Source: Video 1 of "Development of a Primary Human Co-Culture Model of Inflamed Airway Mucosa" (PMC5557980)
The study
The authors grow primary human airway basal cells (one donor without lung disease) at an air-liquid interface on the underside of transwell filters with 3 µm pores, under conditions meant to give a mucociliary epithelium, and use the cultures to study how neutrophils cross the airway lining.

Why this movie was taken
It is part of the basic characterisation of the inverted culture; no neutrophils, bacteria or drug are mentioned for it. It is a two-dimensional cross-section filmed live by micro-optical coherence tomography (µOCT). There is no stain or fluorescent label: grey level reports back-scattered light. Single panel. In the paper's characterisation figure, such images are oriented with the epithelial layer above the plane of the transwell filter; this orientation is assumed, not stated, for the movie. Optical resolution about 2 µm laterally and 1 µm axially. Frame interval and scale bar are not given.

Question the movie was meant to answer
Is there movement in or on the living inverted culture, and if so, where is it and what is it like?

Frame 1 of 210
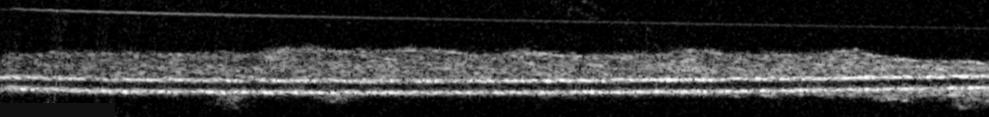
The system is a human airway epithelium rebuilt from basal cells, the stem cells of the airway lining. At an air-liquid interface, such cells normally give rise to ciliated cells, which beat in coordinated waves, and secretory cells, which release mucins. Together they carry mucus and trapped particles away. Growing the layer on the underside of the filter leaves its basal side facing the upper chamber, where neutrophils can later be added to cross in the physiological direction, basal to apical.

Here the cells form a continuous, gently undulating layer, mostly two to three times as thick as the filter but thinner toward one end, and the filter's two faces appear as strong parallel reflections. If the filter is about 10 µm thick, as is common, the epithelium is probably 20–28 µm over most of its length, consistent with multilayered or columnar cells. Scattering within it is mottled, without resolvable cell borders. Assuming the apical side faces away from the filter, its edge is slightly ragged, with faint wisps that could be cilia, mucus or speckle. The thin, smooth line beyond is probably a fluid surface or chamber interface. Patchy scatter on the filter's far side could be cells, debris or signal from the tissue above.

The layer looks intact, but one frame cannot show beating; the coming frames test whether its surface moves.

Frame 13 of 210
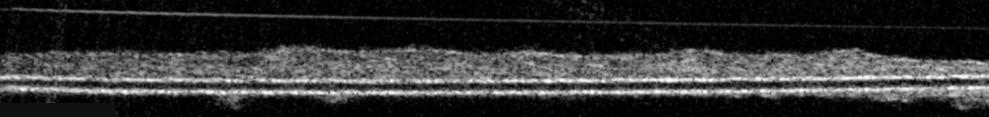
The epithelium is probably beating its cilia. Along its outer edge, small wisps rise and fall on several of the low crests, while the filter and the layer's overall contour hold still, so this is not the whole culture shaking. On one crest the highest wisp shifts along the surface over a few frames, then a similar sequence seems to begin again about eight frames later. A neighbouring crest also sharpens briefly and does so again at about the same spacing.

Localised, repeating motion that returns to its start fits cilia sweeping through power and recovery strokes better than mucus drifting past. It also makes static speckle a less likely explanation for the wisps seen in the first frame. Two apparent cycles are thin evidence, and without a frame interval no beat frequency can be given.

Inside the layer, the scatter flickers but keeps its main pattern, so the cells show no clear displacement. No mucus transport is evident yet.

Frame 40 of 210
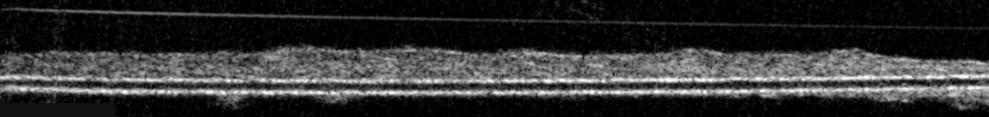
The epithelium keeps moving at its apical edge, and this is also visible on a flatter stretch beside the first crest, so the activity is not limited to the crests. There a small tuft changes from an arch to a low dome, stands up briefly as a taller, blurred peak around frame 27, then settles into a broader ridge. It stays over the same spot throughout, as expected of cilia rooted in one cell or a small group, and unlike mucus being carried past. A mucus strand tethered there and stirred by neighbouring cilia could look similar.

This tuft's shapes do not repeat regularly at this sampling, but the early rhythm continues on the middle crest, where a tip rises at about frames 20, 27–28 and 37, roughly eight frames apart. Cilia on different cells may therefore keep different timing.

Scatter in the deeper cells keeps its main pattern beside the unmoving filter, while scatter nearer the surface changes somewhat more. The motion therefore probably arises apically; the weaker change below could be gentle shaking, or light altered on its way through the moving cilia. The layer's contour is unchanged, and no directional mucus transport is visible.

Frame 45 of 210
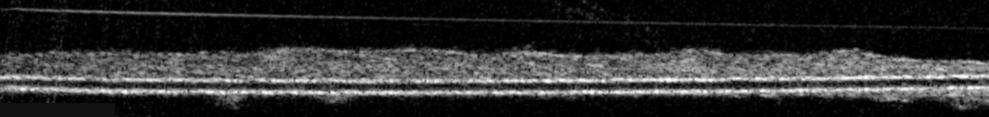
The epithelium's apical edge stays active on the first crest, which changes outline from frame to frame. It is a smooth, flat-topped dome at frame 41, splits into two small peaks with a dip between them by frames 42–43, lifts a faint arc off one shoulder at frame 44, and is low and nearly flat again at frame 45. Rising and flattening over a fixed base fits cilia on one or a few cells standing up and folding down, though a tethered mucus strand stirred by cilia remains possible. A fine tip also stands up on the middle crest at frames 44–45, eight frames after its last lift at 37, so the rhythm seen there goes on while the first crest runs through its own changes.

The edge looks different in nearly every frame, so the motion is fast relative to the sampling. Five intervals are too few to find a rhythm on the first crest, and no consistent sweep direction emerges.

Beneath, the main scatter pattern of the deeper cells persists and the filter holds still, which again places the movement at the apical surface. No mucus transport is visible.

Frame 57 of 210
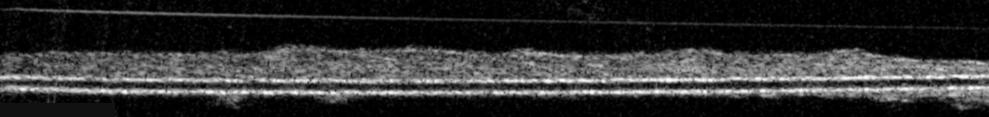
The epithelium is still beating at its apical edge, and the eight-frame rhythm suspected early on now gains support. On the middle crest, a small wisp stands above the surface at frame 45, lies low at 47–49, shows as a faint lift slightly along the slope at 51, rises at nearly its original place at 53, and is flattened again by 55–57. The neighbouring crest toward the first one seems to sharpen at frames 47 and 55, the same spacing but slightly later.

Return to one spot fits rooted cilia repeating their stroke; stirred, tethered mucus would still need beating cilia beneath it. The offset suggests the crests are not in phase, which argues against whole-sample vibration but is too little to show a travelling wave. A faster beat could also appear as eight frames through undersampling.

Deep scatter beside the still filter keeps its pattern, and no mucus transport is visible.

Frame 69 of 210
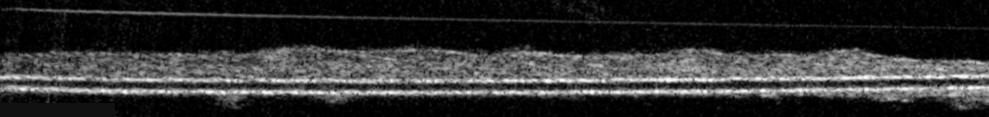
The epithelium is probably still beating its cilia, and the middle crest shows two full lifts. On its flank a thin arc rises clear of the surface at frame 59, leaving a dark gap beneath, and two frames later a compact tip stands over the crest at 61. The crest carries only a low fringe by 65, then the arc rises over almost the same place at 67 and the tip stands again at 69. A faint fringe over the adjoining trough is also raised at 60–61 and again at 68–69, so the low ground takes part too. Arc, tip and fringe all recur after about eight frames, although a faster beat could still be aliased.

The arc lies about 3 µm above the cells and the tip reaches about 5 µm, on the assumed filter scale. In other cultured human airway epithelium, µOCT shows cilia tips 3–5 µm above the cells in the recovery stroke and about 7 µm in the effective stroke (PMC3553101), so cilia fit well. A mucus strand lifted by their tips could look the same.

A bright scatterer near the filter stays put throughout, so the deep cells are not moving with the surface. No mucus transport is visible.

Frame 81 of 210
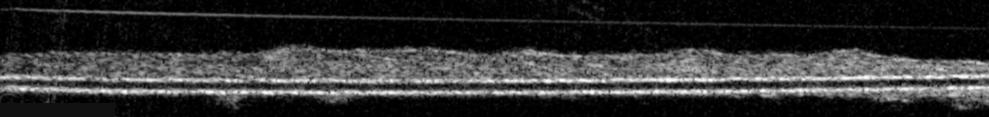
The epithelium is probably still beating its cilia, and the eight-frame rhythm now shows at two different phases on the middle crest. A small tip stands above the surface at frame 69 and again at 77, while a low, rounded cap lies over nearly the same spot at 73 and again at 81. This alternation fits a tuft extending and folding down over one cell or a few cells. The match is imperfect: faint, detached scatter hangs above the crest at 71, but at 79 the surface is almost bare. Cilia moving through the imaged plane, or a little mucus lifted by their tips, could explain that. A faster, aliased beat also remains possible.

The raised tip reaches roughly 4 µm above the cells on the assumed filter scale, within ciliary length. A bright scatterer midway through the layer holds its position throughout, so the beating does not visibly displace the cell bodies beneath. No directional mucus transport is visible.

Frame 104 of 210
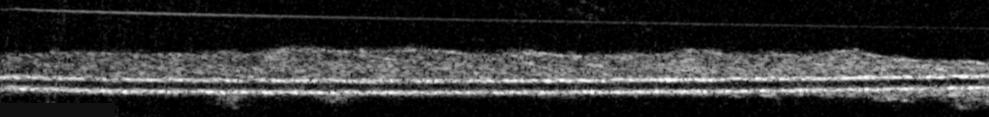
The epithelium is still active at its apical edge, probably through beating cilia, and the flatter stretch before the first crest takes part. There the surface cap broadens by frames 85–89, stands narrower and more domed at 93–96, then lies low and smooth again at 100–104, all over the same base. Cilia rooted in one or a few cells fit this, though tethered mucus remains possible. On the middle crest a tip rises at about 86 and again at 102, two eight-frame cycles apart, with the lift expected between them too weak to tell from flicker.

Just beneath the cap, a thin dark cleft, perhaps a cell border, keeps its place but is darkest at 88, 91 and 101. Over these frames it keeps no clear eight-frame rhythm, and speckle could contribute. Its change could reflect the upper cytoplasm being shaken, or altered light passing through moving cilia above.

The deep scatterers beside the filter stay put, and the layer's contour is unchanged, so the cells are not rearranging. No mucus transport is visible.

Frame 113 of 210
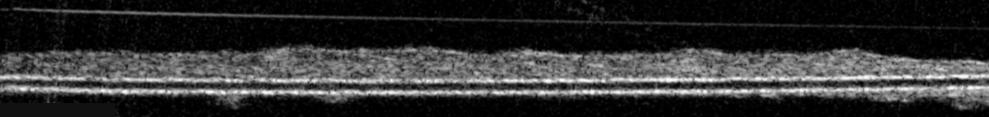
The epithelium is still active at its apical edge, probably through beating cilia, and two neighbouring patches on the flatter stretch before the first crest appear to move separately. The established cap stays over one base but is low and broad at frame 104, domed at 107, steep-sided at 110 and low again at 111. A second tuft beside it rises sharply at 105, has sunk into the surface by 107, and is only slightly raised again at 113. Different timing so close together suggests separate ciliary tufts, on one cell or neighbours, rather than shaking of the whole layer, though one sheet of stirred mucus could also deform unevenly.

The weak return at 113 only partly fits the eight-frame rhythm, which is steadier on the middle crest, where a tip stands at about 110. The dark cleft beneath the cap is distinct at 107–109, nearly gone at 111–112 and partly back at 113.

Deep scatterers and the filter hold still, and no mucus transport is visible.

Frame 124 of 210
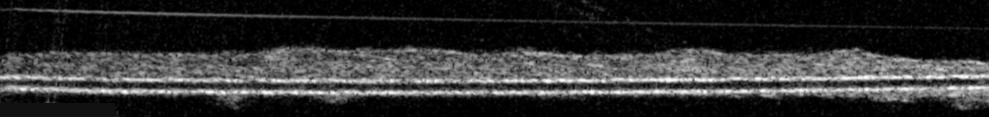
The epithelium is still active at its apical edge, most likely through beating cilia, and the flatter stretch again goes through something like a full cycle. The established cap is a rounded dome at frame 115, low and ragged at 117, drawn into a peak at 119, flat-topped at 120, and sinks again by 122–124. Its neighbouring tuft follows different timing: it is nearly flat at 119, stands up at 120–122 as the cap broadens and lowers, and is flat again at 124. This supports separately timed ciliary tufts, although unevenly stirred, tethered mucus remains possible.

The dark cleft beneath darkens from 113 to 117, fades at 119–122 and returns at 124; with its dark phase at 107–109, that gives three returns about eight frames apart. The filter below this stretch brightens and dims slightly at the same pace without moving. Light altered on its way through the beating cilia therefore explains the cleft's fading better than shaking of the cytoplasm, although both may occur; speckle and aliasing remain caveats.

Deep scatterers hold still beside the filter, and no mucus transport is visible.

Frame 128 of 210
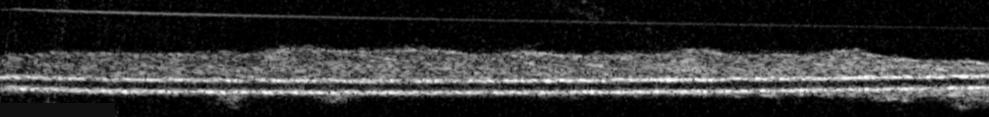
The epithelium is still active at its apical edge, most likely through beating cilia, and the first crest shows how changeable its outline is. Its surface is low and ragged at frame 124, rises into a broad cap at 125, parts into two small tufts with a dip between them at 126, draws up on one shoulder at 127, and at 128 carries a thin arc over that shoulder. A dome, a split and an arc were also seen at frames 41–44, but the likeness is loose and several other stretches resemble those frames more closely, so it is not evidence of a fixed stroke order.

Better evidence comes from timing over the frames so far. The crest's shoulder toward the flatter stretch recurs about every 7.6 frames and the neighbouring patch near the top about every 9.6. Two tufts beating at different rates would keep slipping past each other, which fits the crest's ever-changing outline and makes random speckle unlikely. Tethered mucus driven by cilia could still contribute.

Beneath the crest, a bright scatterer near the filter keeps its place, so the cell bodies are not moving with the surface. No mucus transport is visible.

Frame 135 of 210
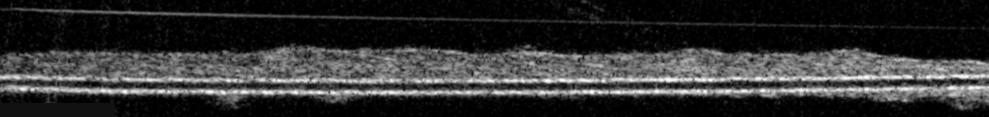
The epithelium is still active at its apical edge, most likely through beating cilia, and the middle crest now goes through what looks like one full cycle. Faint scatter hangs above the crest at frame 128, the remnant of a tip that stood there at 127; a low, smooth cap hugs the surface at 129, a small tip stands up on the slope at 130, and the edge is low again at 131. A hazy fringe then builds at 133, lifts into an arc at 134 and brightens at 135, with a dark gap beneath.

The lifted scatter returns to nearly the same place eight frames after 127, centred roughly 4 µm above the cells on the assumed filter scale. It also resembles the lifts seen near there at frames 59–61. This supports the eight-frame rhythm, though aliasing remains possible. The arc could be ciliary tips, or mucus they raise and lower.

The bright scatterer midway through the layer stays put, so the cell bodies are not visibly displaced. No mucus transport is visible.

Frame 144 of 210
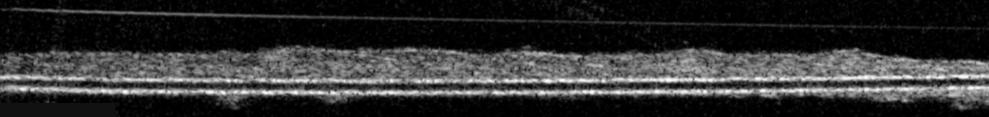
The epithelium is still active at its apical edge, most likely through beating cilia, and the middle crest repeats the cycle described in the last note, eight frames later. Its lifted arc at frame 135 has gone by 137, when the surface is smooth as at 129. A small tip stands up at 138 as at 130, the edge is low again at 141, and the arc with a dark gap beneath returns over the same place at 143. Several phases recurring in order are better support for the rhythm than one returning shape, though a faster, aliased beat or mucus lifted by cilia remains possible.

The low ground before the last crest is active too. Two small tufts show at 137, one brightens at 139, and the other stands tallest at 143 before lying nearly flat at 144. A dark spot in the upper cytoplasm fades by 143–144, while deep scatterers beside the filter hold still, so motion remains concentrated apically. No mucus transport is visible.

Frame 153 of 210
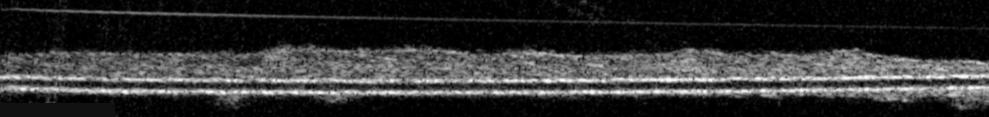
The epithelium is still active apically, most likely through beating cilia, and here scatter also changes inside the cells. In the low ground before the first crest, a small dark spot with a brighter rim appears in the upper cytoplasm at frames 145–147, breaks into fragments by 149–151, and gives way to a broader dark patch at 153. Changes reach roughly 10 µm below the surface on the assumed filter scale, while the scatterers beside the filter keep their pattern.

Frames 145 and 153 look different, but scarcely more so than other frames eight apart at this place, so this is not a distinct rearrangement. Over the frames so far the spot's darkness partly follows the eight-frame rhythm of the surface, on top of slower, irregular change. Light altered by the cilia beating above could give the rhythmic part; organelles or granules moving within the cells could give the slower part, but speckle cannot be excluded.

On the crest's shoulder, a wisp leans out at 149, flattens at 150 and rises again at 151. The middle crest's lifted scatter returns at 151, again eight frames after 143, supporting the rhythm, though aliasing remains possible. No mucus transport is visible.

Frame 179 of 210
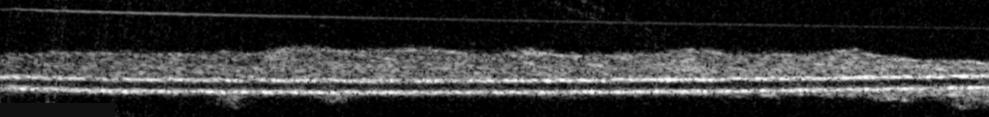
The epithelium is still active apically, most likely through beating cilia, and the middle crest runs through three regular cycles. A bright tip stands about 5 µm above the cells, on the assumed filter scale, at frames 159–160, 167–168 and 176, eight to nine frames apart. Each time a thin arc or fringe lifts from the crest's near side first, as at 166 and 175, and a cap hugs the surface two or three frames after the tip, as at 162, 170 and 179. The low surface at 157 belongs to the phase before a lift, so it does not break the rhythm.

This steady order over one base is what a rooted tuft standing up and folding down would give. During each lift the raised scatter passes from the crest's near side toward the last crest, which hints at the direction of the stroke. Mucus lifted by cilia could look alike, and a faster, aliased beat remains possible.

The bright scatterer midway through the layer keeps its place, and the layer's contour is unchanged, so the cell bodies stay put beneath the moving surface. No mucus transport is visible.

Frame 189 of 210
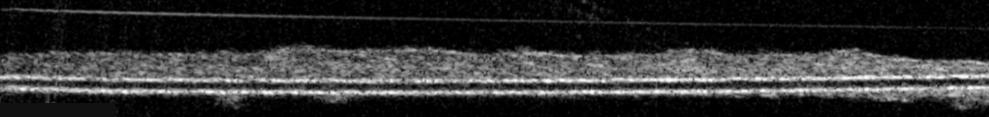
The epithelium is still active apically, most likely through beating cilia, and the middle crest now passes through a fuller sequence. A smooth cap hugs the cells at frame 179, a wisp rises from its near shoulder at 181 and stands as a small tip at 182, and a fragment appears detached above a flatter surface at 184. The cap returns at 186, brightens into a dense, slanted patch at 187, and a ragged tuft is up again at 189, eight frames after the earlier rise.

The order of cap, tip and lifted scatter resembles the cycles at 129–143, which supports a repeating stroke, though aliasing remains possible. Between 181 and 184 the highest scatter shifts slightly toward the last crest, a tentative hint of sweep direction. The bright patch at 187 may be cilia folded together along the surface, where they would reflect more light, or mucus pressed down by them.

The bright scatterer midway through the layer stays put, and no mucus transport is visible.

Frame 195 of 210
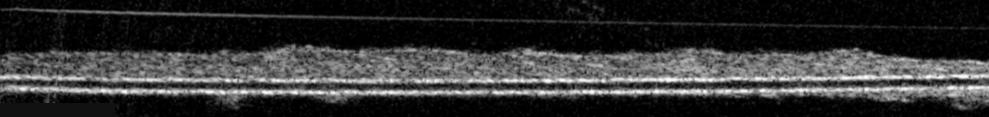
The epithelium is still active apically, most likely through beating cilia, and the middle crest repeats the last note's sequence about eight frames later. The ragged tuft of frame 189 thins to a low, hazy fringe at 190, and faint wisps hang above the surface at 191. A compact tip then stands almost clear of the cells at 192–193, before a low cap returns at 194 and brightens into a dense, slanted patch at 195. The raised scatter, cap and bright patch seen at 184, 186 and 187 thus recur in order at 192, 194 and 195, although the raised tip is now brighter and the small tip of 182 has no clear counterpart at 190.

The return of the dense patch favours cilia folding down over a fixed base, but tethered mucus they press and lift could do the same, and aliasing remains possible. Between 190 and 193 the highest scatter again shifts slightly toward the last crest, which modestly strengthens the suggested sweep direction.

The scatterer midway through the layer stays put, and no mucus transport is visible.

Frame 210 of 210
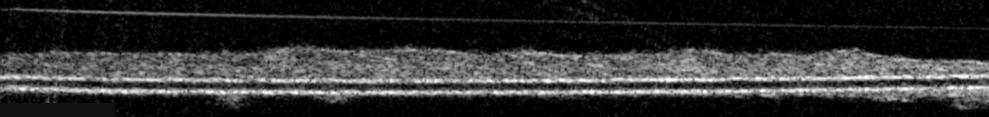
The epithelium is still active apically as the movie ends, most likely through beating cilia. The middle crest keeps its rhythm to the last frames, its tip standing up again at 200–201 and 208–209, eight frames after each previous lift.

On the first crest, the two small tufts of frame 195 return at different intervals. A pointed wisp stands on the near shoulder at 203, eight frames later, while the patch beside it brightens again as part of a thin, smooth arc at 205, ten frames later. That fits two tufts beating at different rates; the arc, which shrinks toward the middle crest at 206–207, could be ciliary tips or a mucus film they lift. The crest is low and ragged by 210.

A small fleck hangs above the trough before the middle crest throughout these frames, brightening most at 204–206. It lies beyond the reach of the moving tips and hardly shifts sideways, so the fluid there is not carrying it along; it could be mucus or debris.

The deep scatterer beside the filter stays put. The movie therefore shows local, rhythmic apical motion over stationary cell bodies, which suits a living ciliated layer. It shows no directional mucus transport, and without a frame interval the rhythm cannot be given in hertz.

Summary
Human airway basal cells can rebuild a lining in which ciliated cells beat and secretory cells supply mucus. Here they form a continuous, gently undulating layer whose contour and deep scatter pattern persist from frame 1 to 210. Above these stationary cell bodies the presumed apical edge moves throughout, most likely because cilia beat. Small tufts rise and flatten over fixed bases on the crests, the flatter stretch before the first crest and some of the low ground; the thin end of the layer is quiet.

The motion is rhythmic. On the middle crest an arc lifts, a tip stands about 5 µm above the cells (assuming a 10 µm filter), and a cap settles, every 8.2 frames for nearly the whole movie; a few lifts around 78–102 are weak. Other tufts keep their own steady rates, from about 6 to 10 frames per cycle. Tethered mucus stirred by cilia could look similar. Activity neither grows nor fades, and no mucus transport is visible.

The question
Largely answered. Movement is present at the epithelium's apical edge, where it is local, rhythmic and fixed in place; frames 127–143 and 159–209 show it best. The edge has a strong peak near eight frames per cycle that the fluid above lacks. The filter does not shift with this rhythm, and different tufts keep different rates, so whole-sample shaking and random speckle do not explain it. Ciliary beating is by far the likeliest cause, but individual cilia are not resolved.

Beat frequency in hertz cannot be given without the frame interval. Airway µOCT has been run at 32–100 frames per second (PMC3553101, PMC11444503), at which these cycles would be roughly 3–16 Hz; a faster, aliased beat is not excluded. On the middle crest the raised scatter moves toward the last crest in most lifts, probably the effective stroke. Flecks above the cells stay put or fade without travelling, though flow across the section or of clear fluid would be missed.

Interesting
1. Neighbouring tufts beat at different rates: on the first crest alone, adjacent patches repeat every 7.6 and 9.7 frames, and elsewhere 6.2, 8.2 and 8.9, similarly in both halves of the movie. Such tufts cannot hold a common wave, which could limit clearance; in human airways, transport is about 48% faster where beating is metachronal (PMC11444503). Sure that rates differ; unsure about the effect on clearance. Test with fast en face video, tracer beads and staining for basal-body orientation.

2. Scatter beneath the tufts, even in the filter, brightens and dims at the rate of the tuft above it, although the filter does not move. Beating cilia probably alter the light passing through them, so rhythmic flicker in the upper cytoplasm (107–124, 145–153) need not mean that the cells are shaken. Slower change inside the cells could be organelle movement or speckle. Moderately sure of the optical part. Test by stopping the cilia, and by comparing ATP-depleted and fixed cultures with live ones.

3. Patchy scatter persists at fixed places on the filter's far side and shows no surface beating (1, 57, 124, 153, 210). Some cells may have crept through the 3 µm pores, as cultured human keratinocytes can (PMC13743076), possibly altering the route neutrophils later take. Low confidence: debris or delayed light from the tissue above is possible. Test with nuclear and keratin-5 staining of cross-sections, and by imaging cell-free filters.

